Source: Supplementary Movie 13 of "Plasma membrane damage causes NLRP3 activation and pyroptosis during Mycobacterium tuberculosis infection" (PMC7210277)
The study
The authors infect human macrophages with Mycobacterium tuberculosis (Mtb) and use live single-cell imaging to study how infection relates to inflammasome activation, host membrane damage and cell death.

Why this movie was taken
It is part of the tests of whether acidified lysosomes are involved in the inflammasome response to Mtb. The cells are THP-1 macrophages (a human monocytic line) expressing ASC-GFP, infected with Mtb H37Rv making BFP. Confocal time-lapse, one merged panel. Red: ASC-GFP, an inflammasome adaptor protein, which clusters into a compact speck where an inflammasome assembles. Green: LysoView633, a pH-sensitive dye marking acidified lysosomes. Blue: Mtb-BFP bacteria. No inhibitor is mentioned for this movie. The printed clock runs from 0.0 to 50.0 min over 101 frames, so about 0.5 min per frame; the time after infection at which the clip starts is not stated. Scale bar 10 µm.

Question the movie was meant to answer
Do the acidic lysosome signal and the ASC signal change over time in an infected cell, and if so, when does each change relative to the other?

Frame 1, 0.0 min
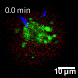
This is a human macrophage holding two systems that *Mycobacterium tuberculosis* can disturb. Its lysosomes normally stay acidic because the V-ATPase pumps protons inward across an intact membrane, and LysoView633 reports that acidity. Its inflammasome adaptor, ASC, normally stays dispersed. In other work, when a sensor such as NLRP3 detects membrane damage or potassium loss, ASC polymerises within minutes into one speck that activates caspase-1, leading to IL-1β release and often pyroptosis. Mtb can provoke this by damaging membranes, largely through its ESX-1 secretion system. The movie asks whether lysosomes lose acidity, whether ASC assembles, and which comes first. Because the dye follows pH, a loss could mean leaking membranes, stalled pumps or a dying cell.

At the start, the cell is infected but appears resting on both counts. ASC-GFP is faint and spread through a cell body roughly 30 µm wide, with no speck. Acidic lysosomes are abundant, crowded into a central mass with a few outliers, so proton gradients are holding. An elongated bacterial group, probably several bacilli, meets this mass at one end, where the BFP and LysoView signals overlap; that end may lie in or against an acidic compartment. Its remainder, and a smaller group nearer the cell edge, show little acidic signal, fitting a non-acidified phagosome, cytosolic bacteria or bacteria outside the cell.

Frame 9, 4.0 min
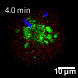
Both systems remain at rest: ASC-GFP is still faint and dispersed with no speck, and the lysosomes hold their acidity, with LysoView signal persisting in the central mass and most outliers. Small rearrangements within the mass look like ordinary vesicle traffic, so there is no sign yet of widespread lysosomal leakage or pump failure.

The host does seem to be moving its bacteria. The elongated group shifts gradually toward and along the lysosome mass by roughly 2–3 µm, more than the micrometre or so by which several outlying lysosomes shift. Because Mtb does not swim, this probably reflects transport or cytoplasmic flow, which makes an intracellular position more likely. Dynein pulling a phagosome along microtubules is one possibility. Only its inner end keeps overlapping LysoView, so closer contact has not visibly brought acidification of the whole group; proximity alone cannot show fusion. The smaller group largely keeps its place near the cell edge.

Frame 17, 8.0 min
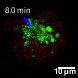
The inflammasome stays unassembled and the lysosomes stay acidic: ASC-GFP remains dispersed with no speck, and LysoView still fills the central mass. On the side away from the elongated bacterial group, lysosomes gather into a few bright, rounded bodies at the mass's edge. This probably reflects clustering, fusion or movement into focus, and shows that these compartments still hold a proton gradient. The mass next to the bacteria looks patchier and slightly dimmer, but not beyond frame-to-frame variation, so I would not call it local leakage.

The elongated group has largely stopped its earlier drift. It stays against the lysosomes, still without an acidic signal along its whole length, so contact is not triggering a visible response. The smaller group keeps its BFP through 7.5 min, apart from a brief dip at 6.5 min, then is almost absent at 8.0 min. A loss this abrupt most likely means that it left the focal plane; bacterial lysis or acid quenching of BFP is less likely, since LysoView does not clearly build up there.

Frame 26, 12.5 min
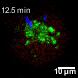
The macrophage still keeps both systems at rest, and the small bacterial group was not destroyed. Its BFP is back by 8.5 min near its former place, so it had been missing in only the 8.0 min frame. Its brightness then varies but the group persists, which fits movement through the focal plane rather than lysis. It still gathers no sustained LysoView signal.

Lysosomes beside the elongated group, which looked patchy and slightly dim at 8 min, include distinct bright bodies by 12.5 min. This argues against progressive leakage there; rearrangement or refocusing explains it better. One small outlying lysosome appears to work its way about 3 µm toward the central mass, probably by microtubule transport, so trafficking continues. The elongated group stays docked, with only its inner end overlapping acidic signal.

ASC-GFP remains dispersed. A streak near the cell edge at 9.0 min lasts a single frame, so it is probably something crossing during the scan, not a stable speck. Bacterial contact has still triggered neither detectable deacidification nor inflammasome assembly.

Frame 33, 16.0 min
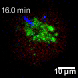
The macrophage keeps gathering acidic lysosomes toward its centre, with no sign yet of lysosomal failure or inflammasome assembly. The outlying lysosome below the end of the mass nearest the elongated bacteria holds its place until about 14.0 min, then moves inward by roughly 2 µm and is indistinguishable from the mass by 15.5 min. Dynein-driven transport is a likely cause, but this resolution cannot separate docking from fusion. Another outlier, on the opposite side, is last clear at 14.0 min; it may have joined the cluster or left focus.

LysoView looks more even and slightly less punctate within the mass, yet bright bodies remain at its edges, so rearrangement explains this better than a general loss of acidity.

The elongated bacterial group pivots slightly but stays docked, with overlap still limited to its inner end. The smaller group dims at 14.0 min and recovers by 15.0 min, supporting focal movement over lysis. ASC-GFP stays dispersed.

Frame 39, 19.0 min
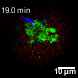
The macrophage is reorganising its acidic lysosomes without losing them, and ASC-GFP stays dispersed with no speck. From about 17.5 min, a small acidic cluster becomes distinct at the lower edge of the mass, and by 18.0 min a dimmer gap separates it from the main group, where lysosomes pack more tightly. LysoView stays strong on both sides, so local crowding and sorting along microtubules explains the gap better than leakage, though movement through focus could contribute. One distant lysosome shifts about 2 µm between 16.0 and 16.5 min, then mostly lingers. It does not approach the mass, so transport is not uniformly inward.

The smaller bacterial group dims from 17.0 min and by 19.0 min lies closer to the lysosomes, perhaps drifting inward while leaving focus. The elongated group tilts slightly but remains docked. Overlap at its inner end fluctuates, giving no clear evidence of further acidification.

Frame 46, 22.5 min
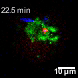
The macrophage has now assembled an inflammasome while most of its lysosomes are still acidic. ASC is dispersed at 20.0 min, concentrates at one tiny site by 21.0 min, is an unmistakable speck at 21.5 min, and appears about 3 µm across by 22.5 min, probably enlarged by its very bright signal. Dispersed ASC-GFP falls by about two thirds in the outer cytoplasm meanwhile, fitting a single nucleus of polymerisation recruiting the soluble pool; in other work, specks deplete cytosolic ASC within about 100 s (PMC8566762). A rounded region beside the lysosome mass gives up its ASC more slowly. It is probably the cell nucleus, whose ASC must first escape through nuclear pores. The upstream sensor, probably NLRP3, is not visible here.

The speck forms among the clustered lysosomes, roughly 7–8 µm from either bacterial group, so ASC is not assembling on the visible bacteria. In other work, NLRP3 is carried to the microtubule-organising centre to form one speck (PMC5493753), and lysosomes also gather there.

LysoView persists at close to its earlier level, so widespread deacidification did not precede assembly; leakage from a few lysosomes could go undetected. The elongated bacteria swing outward, losing most of their acidic overlap.

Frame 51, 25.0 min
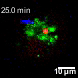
The macrophage's inflammasome has finished its rapid visible growth, while many lysosomes still hold acid about 4 min after ASC began to concentrate. The speck stays about 3 µm across and barely moves, though its saturated signal could hide slow further recruitment. The outer cytoplasm keeps less than a third of its earlier dispersed ASC-GFP, but the rounded region beside the lysosome mass, probably the nucleus, still holds more than half. That reserve has changed little since about 23 min, so ASC is not used up; it is unevenly available. If caspase-1 is now active, it has not yet caused a general collapse of proton gradients: total LysoView is nearly unchanged since the speck appeared.

The lysosomes are regrouping. Those on the side away from the speck condense from a diffuse patch into a brighter cluster by 25.0 min, while their extension toward the probable nucleus is lost after 24.0 min. The centre between clusters looks emptier, but the groups flanking the speck remain bright, and a distant lysosome persists. Clustering or focal movement fits better than widespread leakage, though local loss is possible.

The elongated bacteria settle back by about 1 µm, and their inner end regains slight LysoView overlap from 24.0 min. The smaller group fades again, probably out of focus as before.

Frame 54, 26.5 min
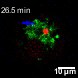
The macrophage's lysosomes now begin to lose acidity, about 4.5–5.5 min after ASC began to concentrate. Total LysoView falls by about a fifth between 25.0 and 26.5 min. The acidic group beside the speck leads, losing about half its signal and shrinking to a faint remnant; the group on the opposite side dims by about a fifth, and the one toward the probable nucleus by only about a tenth. The speck keeps its size, place and brightness, so a large focal shift of the whole cell is unlikely, though vesicles could still disperse or leave the plane individually.

The loss is uneven: a rounded lysosome at the outer edge stays bright, so some compartments still hold protons. Leakage, or failing V-ATPase as caspase-1 and gasdermin D act, could explain the decline, but neither is visible here. Because small local dimming recovered earlier, persistence will be the test.

The cell margin on the bacteria's side starts to draw in, as seen in the outline of faint dispersed ASC, so the cell may be changing shape. The probable nucleus still holds its ASC. The distant lysosome moves about 2 µm farther outward. The elongated bacteria remain docked, with slight acidic overlap at their inner end.

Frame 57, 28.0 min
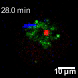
The macrophage's lysosomes keep losing acid signal, so the decline that began by 26.5 min has lasted and looks like real deacidification rather than flicker, about 7 min after ASC began to concentrate. Total LysoView is now about 40% below its level at 25.0 min, and it thins most in the cluster nearest the probable nucleus, where a bright body disappears between 27.5 and 28.0 min. The loss remains uneven: rounded lysosomes at the outer edge and beside the bacteria's inner end stay bright, so some membranes and proton pumps still work. This fits compartments failing one by one, probably downstream of inflammasome activity, though vesicles leaving focus could contribute.

The cell is also rounding up. Its margin pulls in on the bacteria's side and pushes out on the opposite side, giving a smoother outline. The ASC held in the probable nucleus starts to fall as well. Together these suggest that the whole cell is failing, although no death marker is present.

The ASC speck keeps its size and shifts only about 1 µm. The distant lysosome moves roughly 2–2.5 µm farther outward with the advancing margin while dimming, so bulk shape change or drift can explain it without transport. The elongated bacteria slide about 1.5 µm inward, with faint acidic overlap along one side.

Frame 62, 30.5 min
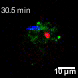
The macrophage loses its lysosomal acid cluster by cluster while its body rounds up, about 9 min after ASC began to concentrate. The cluster nearest the probable nucleus goes furthest: its LysoView tapers into a narrow strand by 30.0 min and is almost gone by 30.5 min. The cluster below the bacteria fades by nearly half, and the one at their inner end dims least. Two rounded lysosomes, one beside that inner end and one at the outer edge, stay bright, so neither dye loss nor pump failure is yet universal. Leaking membranes or stalled V-ATPase would both fit; the most affected cluster may also have partly left focus.

Dispersed ASC in the probable nucleus halves between 28.0 and 30.5 min, leaving a fainter, more even signal inside a smooth, rounded outline. Late recruitment into the speck or escape through failing membranes could explain this; the saturated speck cannot tell them apart.

The bacteria are drawn about 3 µm inward as the margin on their side retracts, twice as far as the speck, which shifts about 1.5 µm. The distant lysosome moves about 2.5 µm outward with the opposite margin. Rounding of the cell, perhaps with some drift, explains these movements better than motor-driven transport. Acidic overlap along the bacteria fluctuates without building up.

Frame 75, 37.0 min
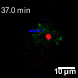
The macrophage's acid loss now reaches the lysosomes that had held out, about 16 min after ASC began to concentrate. The cluster at the bacteria's inner end thins steadily from about 31 min to a faint haze. The two rounded lysosomes stay bright until about 32 min and then decline together: the one beside the bacteria is near half strength by 34.0 min, with a small rebound, and both are about half as bright by 37.0 min as at 30.5 min. A small neighbour of the outer lysosome stands out at 35.0 min, then weakens, probably through focus. This staggered decline, with about a fifth of the 25.0 min LysoView total left, suggests that gradients fail at different rates as pumps lose ATP or membranes leak. In other macrophages, acidic-lysosome dye also fades during pyroptosis, some 6–9 min before the cell becomes permeable (PMC6294780). Death itself is not shown here, and bleaching may contribute.

The cell keeps its smooth, round outline, and little dispersed ASC remains, while the ASC speck stays compact and bright, so the inflammasome outlasts the acidity. Speck, rounded lysosomes and bacteria move together by 1–2 µm, supporting shared displacement. The bacterial group narrows, probably by tilting or leaving focus, with no lasting gain in acid signal.

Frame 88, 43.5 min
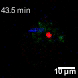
The macrophage settles into a low-acid state and does not restore its lysosomal gradients, about 22 min after ASC began to concentrate. The LysoView haze around the speck thins only slightly further, so the fast phase of loss is over. Weak bodies persist near the bacteria and at the outer edge, flickering without recovery; they may retain some acidity or only residual dye. Because LysoView lost only about a tenth to a seventh of its signal over the first 25 min, steady bleaching alone is a poor explanation. Pump failure, membrane leakage or both remain possible.

The ASC speck neither grows nor disperses visibly, as expected of a stable polymer. It and the remnant near the bacteria shift together by about 1 µm, while the outer remnant moves slightly less. With no clear independent vesicle transport, active trafficking may have slowed, though few vesicles remain visible to judge.

The bacterial group broadens again by 39.0 min, but its BFP signal then weakens by roughly a third to a half from 37 min. A group spread thinly through the focal plane would look like this; bacterial damage or bleaching is possible but not shown. It gains no sustained acid signal.

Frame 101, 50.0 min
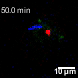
The macrophage ends with its inflammasome intact and roughly nine tenths of its LysoView signal gone, about 29 min after ASC began to concentrate. The haze thins a little further, while weak bodies near the bacteria and at the outer edge persist without lasting recovery, so a few compartments may still hold some acid or residual dye. Dispersed ASC-GFP does not return, as expected if the polymer does not readily disassemble.

Between 49.0 and 50.0 min, the speck, bacteria and nearby remnant shift together by about 1–1.5 µm, the outer remnant less. The bacterial BFP doubles as the group sharpens, so its earlier weakness was mostly focus rather than bacterial damage. The speck's apparent size stays within its usual fluctuation.

In this cell, ASC assembled at about 21 min, and lasting LysoView loss began at about 25.5–26 min. Widespread deacidification therefore followed assembly and cannot have triggered it; earlier leakage from a few lysosomes remains possible. Cell rounding and loss of the last dispersed ASC accompanied the acid loss, so pyroptosis probably drove it, but the movie has no direct death marker.

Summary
A macrophage keeps its lysosomes acidic with V-ATPase pumps and intact membranes, and holds ASC dispersed until a sensor triggers its polymerisation. In this infected cell, both systems looked at rest until about 20 min: LysoView fell by only about a tenth while lysosomes rearranged, and the elongated Mtb group lay against them without acidifying along its length. ASC then concentrated at one site by 21.0 min, formed an unmistakable speck by 21.5 min and appeared about 3 µm across by 22.5 min, while the outer cytoplasm lost about two thirds of its dispersed ASC-GFP. A rounded region, probably the nucleus, kept more than half of its ASC until about 27 min. Total LysoView was almost unchanged by the speck until 25.0 min. Lasting loss began at 25.5–26 min, passed half by 29–29.5 min and reached the most resistant lysosomes between 32 and 37 min. Meanwhile the cell rounded up, its margin retracting on the bacteria's side, and the residual ASC in the probable nucleus drained away. Weak remnants, about a tenth of the starting signal, persisted to 50.0 min, while the speck remained. Caspase-1 activity and pyroptosis probably link assembly to this decline, through leaking membranes or failing pumps, but the movie reports neither directly.

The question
Yes, both signals change, and ASC changes first. ASC is dispersed at 20.0 min and a speck by 21.0–21.5 min; the 25.0 min frame is the clearest, showing a full-sized speck among bright lysosomes. Sustained LysoView loss starts about 5 min after assembly, is plain at 30.5 min and nearly complete at 50.0 min. The order is clear for this cell: widespread deacidification did not precede assembly. It fits other macrophages, where LysoTracker fades during pyroptosis, 6–9 min before membrane rupture (PMC6294780), and another movie of this study, in which mitochondrial potential collapses about 5 min after the speck. Bleaching is a poor explanation: in an infected cell with the same dye, LysoView fell by only about a fifth over two hours (Supplementary Movie 11, imaged less often). The cause is answered only partly. A few lysosomes or a phagosome could have been damaged unnoticed before 21 min; in Supplementary Movie 9, galectin-3 marks bacteria about 3 min before the speck. One cell without an inhibitor or uninfected control cannot show whether acidified lysosomes are required, or whether the inflammasome caused their later failure.

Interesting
The speck forms among clustered lysosomes, about 7–8 µm from the visible bacteria. ASC may assemble near the microtubule-organising centre rather than on Mtb. The separation is clear within this plane; the site's identity is a guess. Labelling centrosomes and trans-Golgi, with and without nocodazole or a dynein inhibitor, would test it.

ASC leaves the cell in two steps: the outer cytoplasm empties within about 2 min of speck formation, but a rounded region holds a plateau until about 27 min and loses most of the rest by 31 min, as acidity falls. It may be the nucleus, feeding the speck slowly or leaking as membranes fail. I am fairly confident of the two steps, less of the cause; Supplementary Movie 5 shows ASC retained in nucleus-like lobes. A nuclear stain, an unsaturated speck signal and gasdermin D knockdown would separate these.

Lysosomes fail at different times: two rounded ones stay bright until about 32 min and are near half strength by 37 min. They may differ in membrane strength, pump activity or repair. I am moderately sure, because focus could contribute. Galectin-3 and ESCRT reporters in z-stacks, with gasdermin D knockout, would separate leakage from pump failure and death.

The inner end of the bacterial group lies about 8 µm from the speck at 25.0 min but roughly 5–6 µm away at 30.5 and 50.0 min. The cell's margin retracts on that side over 25–31 min, so rounding probably carries the bacteria inward. Confidence is moderate, since tilt and drift matter. Three-dimensional tracking with membrane and death markers would test this.

